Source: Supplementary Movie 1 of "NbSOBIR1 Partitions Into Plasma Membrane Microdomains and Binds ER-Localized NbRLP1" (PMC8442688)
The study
The authors examine the receptor-like kinase NbSOBIR1, an adaptor for receptor-like proteins in plant immunity, in Nicotiana benthamiana leaves. They use transient expression of fluorescent fusion proteins, live confocal imaging and biochemistry.

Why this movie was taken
It is the basic time-lapse of NbSOBIR1 alone, with no elicitor treatment mentioned and no second fluorescent protein. Leaves expressing NbSOBIR1-mCherry by agroinfiltration were imaged with a Zeiss LSM880 confocal with Airyscan, focusing only on the periphery of a leaf epidermal cell. There is one panel and one channel, shown in grey: brighter means more NbSOBIR1-mCherry signal. The stated interval is 5 s and the stated total length 16 min; the file has 100 frames, which at 5 s each would cover only about 8 min, so the real time per frame is uncertain. No clock is visible. The red scale bar at lower right appears to read 5 µm, but its label is very small.

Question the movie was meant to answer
How is the NbSOBIR1-mCherry signal distributed at the cell periphery, and does that distribution change over time, and if so how?

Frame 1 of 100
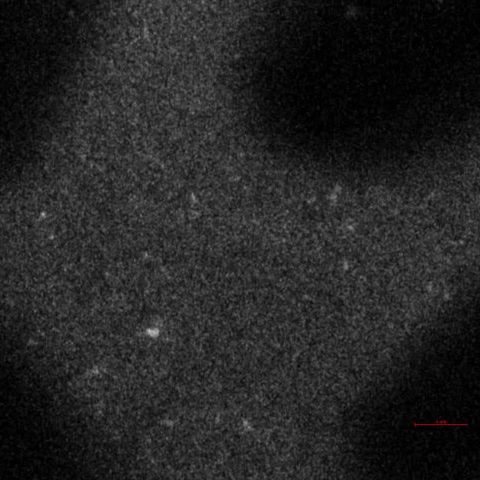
The movie looks face-on at the outer edge of a leaf epidermal cell, where turgor presses the plasma membrane against the wall and the large vacuole leaves only a thin layer of cytoplasm beneath. NbSOBIR1 is a single-pass receptor kinase, with leucine-rich repeats facing the wall and a kinase domain in the cytoplasm. In other work, SOBIR1 associates constitutively with receptor-like proteins, which lack a kinase of their own, and the complex recruits BAK1-type co-receptors once a ligand binds. Such receptors reach the surface by secretion and can leave it by endocytosis, so the mCherry tag could report both the membrane pool and vesicles in transit. With no elicitor mentioned, the movie probes the receptor's baseline distribution and its stability.

At the start, most NbSOBIR1-mCherry is spread as a weak, fairly even sheet across the cell face, as expected for a plasma membrane protein. A few brighter puncta, mostly under about a micrometre, stand out from it, including one larger, brighter body. They could be endosomes, Golgi or secretory vesicles, or membrane clusters; one frame cannot separate these. The dark flanks are probably where the curved, lobed surface leaves the focal plane. The fine grain of the sheet is largely noise, so it is not evidence of nanodomains.

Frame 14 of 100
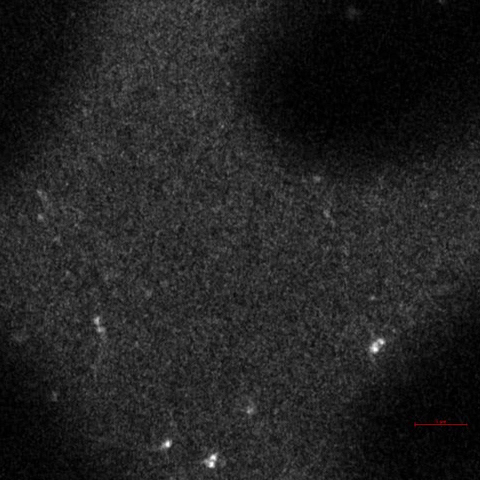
NbSOBIR1 now separates into two pools: a plasma membrane sheet that keeps its distribution while fading by about a tenth, probably from bleaching, and mobile bodies that are probably vesicles or organelles in the thin cytoplasm beneath. The large body seen at the start lingers through frame 4, then probably runs about 6.5 µm within one frame interval, looking stretched out at frame 5. Much brighter bodies then appear around frames 7 to 10. One near the lower edge probably runs about 6 µm and then 4.5 µm in successive frames before halting at frame 9. Others stand in a row at frame 8, and a two-lobed one near them moves about 3 µm toward the cell's curved margin by frame 12 and stays there through frame 14.

Such go-and-pause motion fits acto-myosin transport, either by motors on the bodies or by the streaming they drive. In other N. benthamiana leaf cells, Golgi and secretory vesicles average about 1 µm/s, with many nearly still (PMC4591342). Fixed membrane clusters are unlikely for the travelling bodies. Their sudden brightness, with no local loss from the sheet, suggests arrival from deeper cytoplasm or outside the view. Without a compartment marker, secretory and endocytic cargo cannot be told apart.

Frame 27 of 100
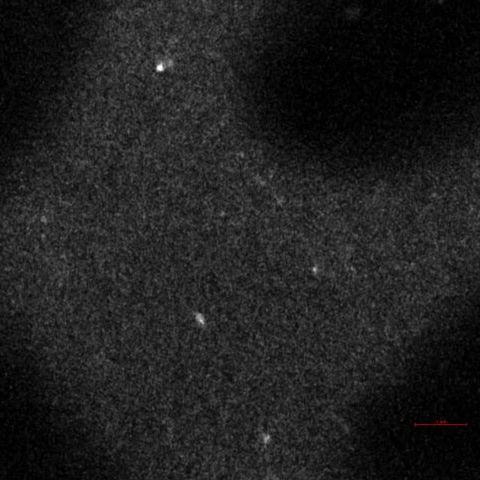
The mobile NbSOBIR1 bodies turn over while the membrane pool keeps its pattern and fades smoothly, to about four fifths of its starting brightness, so the baseline state looks like continuous traffic beneath a sheet that is not rearranging. The two-lobed body parked at the cell margin is gone by frame 15, and the lower cluster, parked since frame 9, shifts about 3 µm between frames 16 and 18, lingers, then dims by frame 25.

In the upper lobe a bright body appears at frame 20 and resolves by frames 23 to 24 into a line of at least two, 2 to 3 µm apart. One then probably runs about 6 µm inward along the concave margin by frame 25, while the other stays behind. This fits a motor or stream picking up one compartment of a group.

A pair of dimmer bodies stays together from frame 14 with changing spacing until one jumps about 5 µm inward at frame 24. Two bodies are close together there at frame 25, and the single elongated body at frame 27 could be them merged or one member, so fusion or fission is unproven.

One faint spot near the left flank recurs in almost the same place, so a tethered compartment or membrane cluster remains possible there. Bodies leaving without local sheet brightening probably move out of focus; bulk delivery to the membrane is not evident.

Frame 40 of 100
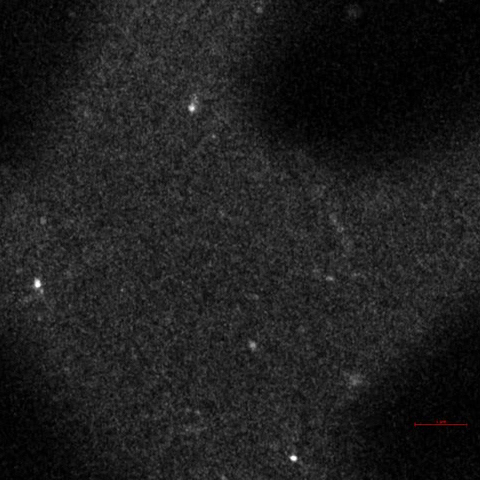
The NbSOBIR1 bodies alternate between lingering and long moves, under a membrane sheet that keeps fading evenly without changing its pattern. The upper-lobe body stays near its site through frame 31, is probably caught on the way at frame 32, and lies about 7 µm inward at frame 33. It brightens and then drifts back 3 to 4 µm by frame 40. Its inward run averages about 0.4 to 0.7 µm/s, depending on the true interval, plausible for acto-myosin transport. A faster traveller probably crosses the opposite side of the face between frames 31 and 33, covering about 9 µm and then 4.5 µm.

The elongated central body gives way to two bodies about 2 µm apart at frame 31. This favours the earlier idea of a close pair over a permanent fusion, but fission is also possible.

Near the left flank, a body appears at frame 31, a bright group is there at frame 36, and only one is evident by frame 38, so this strip of cytoplasm is probably a busy route. The faint spot just beside this traffic stays within about half a micrometre, which strengthens the case for tethering. Another small body, toward the right, barely shifts until frame 33 and then creeps 1 to 2 µm, so mobility differs among compartments.

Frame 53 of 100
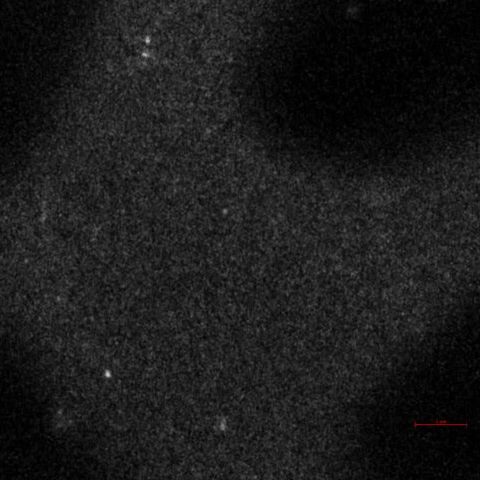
The cell's thin cytoplasm briefly gathers many NbSOBIR1-carrying bodies together and then clears them, while the membrane sheet shows no step in brightness, only its continued slow fading. At frame 41 a very bright cluster, 2 to 3 µm across, is already in view with a smaller group about 4 µm from it. Its separate lobes suggest several grouped compartments rather than one large body. It moves about 5.5 µm toward the curved cell margin by frame 45 and is gone by frame 46.

A smaller group then appears near where it vanished and travels back the other way, slowly until frame 50 and then about 6 µm per frame, covering some 16 µm by frame 52 before it too is gone. It could be a remnant of the cluster or a newcomer. Opposite directions along one side of the cell fit separate actin tracks or a shift in streaming. Streaming cytoplasm probably carried the cluster into and out of the focal plane; dispersal is also possible, but bulk fusion with the membrane is not supported.

The upper body creeps about 1 µm until frame 49, then probably moves about 5 µm outward over two frames, ending as two bodies about 1.3 µm apart. The left-flank spot still recurs, and a faint central one also stays nearly fixed, so tethering may not be unique to one site.

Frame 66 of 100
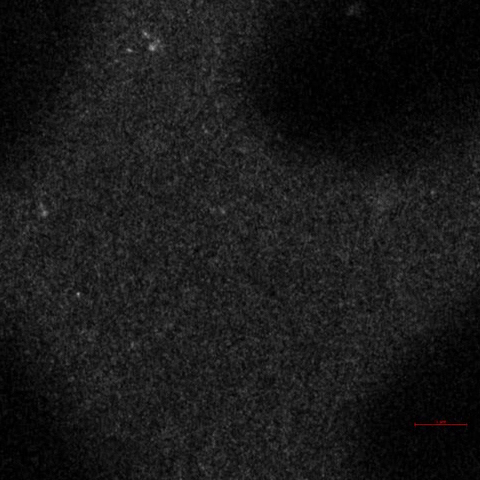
NbSOBIR1-carrying bodies now divide between those passing through and those kept at local stations, while the membrane sheet shows no clear redistribution. The largest passage is brief: beside the left margin a very bright, many-lobed cluster, 2.5 to 3 µm across, fills in at frame 54, where only faint bodies had been. By frame 55 a dimmer, smaller cluster lies about 15 µm farther along that flank, and it is gone at frame 56. If this is one cluster, it moved as fast as rapid streaming allows, at least 1.5 µm/s; two clusters passing in turn are also possible.

In the upper lobe, the pair becomes three or more small bodies that rearrange within about 2 µm through frame 66. This confined jostling suggests restrained compartments, perhaps endosomes or Golgi-associated vesicles held by actin or the endoplasmic reticulum; newcomers and fission remain indistinguishable.

On the left flank, the recurrent spot resolves into two or three points at frame 57 and persists. It may be a small docking region rather than the single tethered body I proposed earlier. The central spot also holds within about 0.3 µm.

Below, one body jumps about 2 µm by frame 54, pauses, and has left by frame 58. A nearly stationary neighbour shifts almost 3 µm at frame 58 and is then lost. Neither leaves a membrane patch, so transport away is likelier than bulk delivery.

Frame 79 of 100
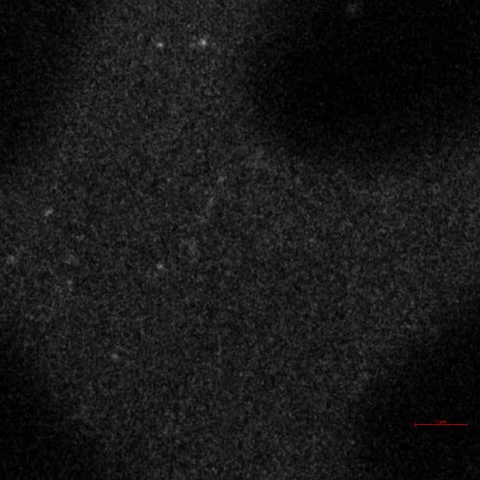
Restraint on the NbSOBIR1-carrying bodies proves temporary: some stay at local stations while others leave, and the membrane sheet keeps its pattern as it fades. In the upper lobe, bodies jostle within about 1 to 2 µm through frame 73. One then glides away in small steps of 1 µm or less, reaching about 4 µm from its neighbour by frame 77, while the neighbour barely shifts. This is much slower than the long runs, so the body may have been dragged or only intermittently engaged by a motor.

The left-flank spot still holds within about 0.5 µm, but the central spot drifts and looks double by frame 77, then is gone from its site by frame 79, with a faint body 2 to 3 µm away. My tethering idea therefore needs to be a long pause there, not permanent anchoring.

Between them, a bright body at frame 73 may jump about 5 µm by frame 74 and then linger, although a fainter body already near that stop could instead have brightened. Faint linear signal crosses this region in successive frames 71 to 73, small bodies stand in a row there at frame 78, and a line shows again at frame 79. Repetition along roughly one path makes motion blur less likely and favours cargo strung along a track or a tubule; actin is not labelled.

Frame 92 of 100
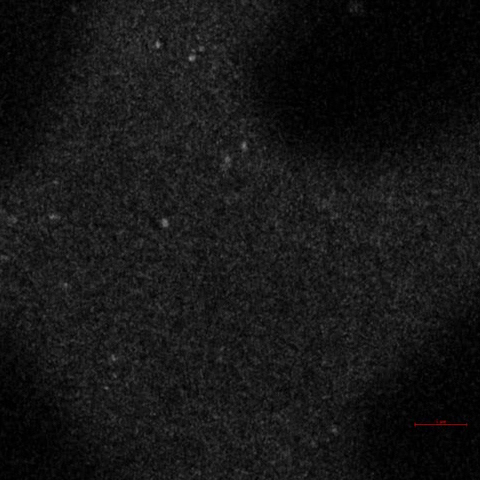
The NbSOBIR1 compartments keep switching between transport and holding, beneath a membrane sheet whose pattern does not change. The clearest transport is a bright body that enters the lower left of the face at frame 84, then probably covers about 9 µm and 5 µm in successive frames and stops at frames 86 to 87 less than 2 µm from another body, before it is gone at frame 88. At roughly 1 to 2 µm/s, depending on the true interval, this run suits acto-myosin transport, and it leaves no membrane patch.

The body it visits is the one that has lingered near the centre since frame 74. It creeps about 3 µm between frames 81 and 85 and then holds within about 0.8 µm to frame 92, so it probably found a new stop rather than drifting freely.

Near the concave margin, compartments seem to reuse a route: a cluster present at frame 81 is gone by frame 83, then a body occupies almost the same spot at frame 90. It probably moves about 3 µm by frame 91, toward another body that has lingered since frame 88. This lies beside the earlier linear signal, so a persistent track, probably actin, becomes more plausible.

In the upper lobe, the separated bodies are restrained again: one stays within about half a micrometre while its partner jostles and appears as two. The left-flank spot also persists, having shifted by up to about 1 µm.

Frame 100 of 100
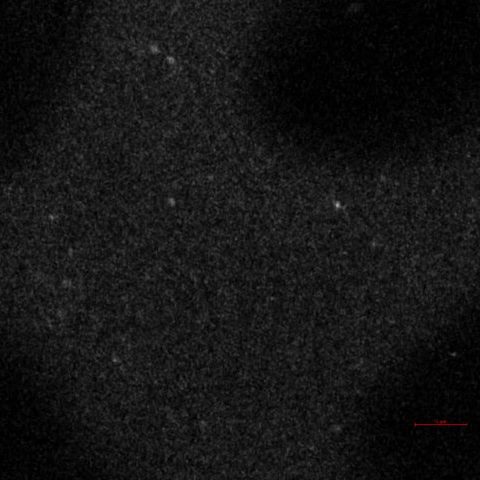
The NbSOBIR1-carrying bodies keep trafficking to the end, with no visible remodelling of the membrane pool, which has faded evenly to a little under half its starting brightness. Near the concave margin, two bodies close from about 2 to 1.3 µm by frame 93. At frame 94 the brighter is absent and a bright body sits about 9 µm away, along the cell face; the fainter one is stretched out, then shifts and is gone by frame 96. The distant body could be the same compartment after a run within one frame interval, roughly 1 to 2 µm/s, or a newcomer. It then creeps about 1 µm before holding nearly still, so it probably docked.

In the upper lobe, the inner body steps toward its partner, narrowing the gap from about 3.5 to 2 µm by frame 94, so separation there is reversible. The central body creeps, then jumps over 1 µm by frame 99 and looks double, with a third body close by, before appearing single again, so a brief encounter is likelier than stable fusion. The left-flank spot never leaves.

At baseline, then, NbSOBIR1 appears as a surface sheet of unchanging pattern above mobile compartments; whether these are secretory or endocytic remains open.

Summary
NbSOBIR1 is made in the secretory system and works at the plasma membrane as an adaptor for receptor-like proteins. In this cell, with no elicitor mentioned, most NbSOBIR1-mCherry forms a weak, fairly even sheet across the cell face, with a few mobile bodies that probably lie in the thin cytoplasm beneath. Frame 100 falls at about 8 min at 5 s per frame, or 16 min if the stated length is right.

Bodies come and go throughout. Bright ones appear around frames 7–10, a large cluster is in view at frames 41–45, another at frame 54 lasts a frame or two, and an upper-lobe pair separates by 77 and closes again by 94. Runs of up to about 9 µm between frames alternate with pauses, as expected for acto-myosin transport, although actin was not labelled.

The sheet keeps its pattern while its brightness falls smoothly by a little more than half, by a similar fraction across most of the face and with no step when clusters arrive or leave. Even, gradual dimming probably reflects bleaching, though slow loss or focus drift could contribute.

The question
NbSOBIR1-mCherry is distributed as a continuous membrane sheet plus sparse, mostly submicrometre bodies. The sheet's pattern does not visibly change, while the bodies change position, number and brightness throughout. Frames 1, 27, 53, 79 and 100 show this contrast; frames 41–46, 53–56, 84–87 and 93–94 show the fastest reorganisation.

The movie answers partly. It clearly shows two pools with different dynamics at this scale. It cannot show whether the bodies are endosomes, Golgi or secretory vesicles, whether they exchange with the membrane, or whether the sheet contains nanodomains beneath the noise. Speeds of about 1 to 2 µm/s in the longest runs fit Golgi or vesicles in this tissue (PMC4591342), but the uncertain interval limits them, and a single overexpressing cell limits generality. In the companion movie taken after ParA1, bodies are denser and mostly stay put, but one cell each cannot establish an elicitor effect.

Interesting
1. A left-flank spot stays within roughly 1 µm from frame 1 to 100 while other bodies pass, and looks like two or three points around frame 57. It could be a docking site, an endoplasmic reticulum–plasma membrane contact or a membrane cluster. Persistence is fairly certain, identity is not; autofluorescence must be excluded. Test with untagged leaves, contact-site markers such as SYT1 or VAP27, and photobleaching recovery.

2. Bodies pair and separate repeatedly, in the upper lobe (frames 20–27 and 53–100) and near the centre (27–31 and 86–99). This may be shared tracks, transient contact or fusion and fission. Proximity is clear, but exchange is unproven. Test with faster volumetric imaging, photoconvertible NbSOBIR1 and ARA6, ARA7 or Golgi markers.

3. Bodies near the concave margin seem to reuse a route, with faint linear or beaded signal nearby at frames 71–73 and 78–79. It could be an actin track or tubule; confidence is low to moderate because identities are often lost between frames. Test with Lifeact co-imaging, latrunculin B and myosin XI inhibition.

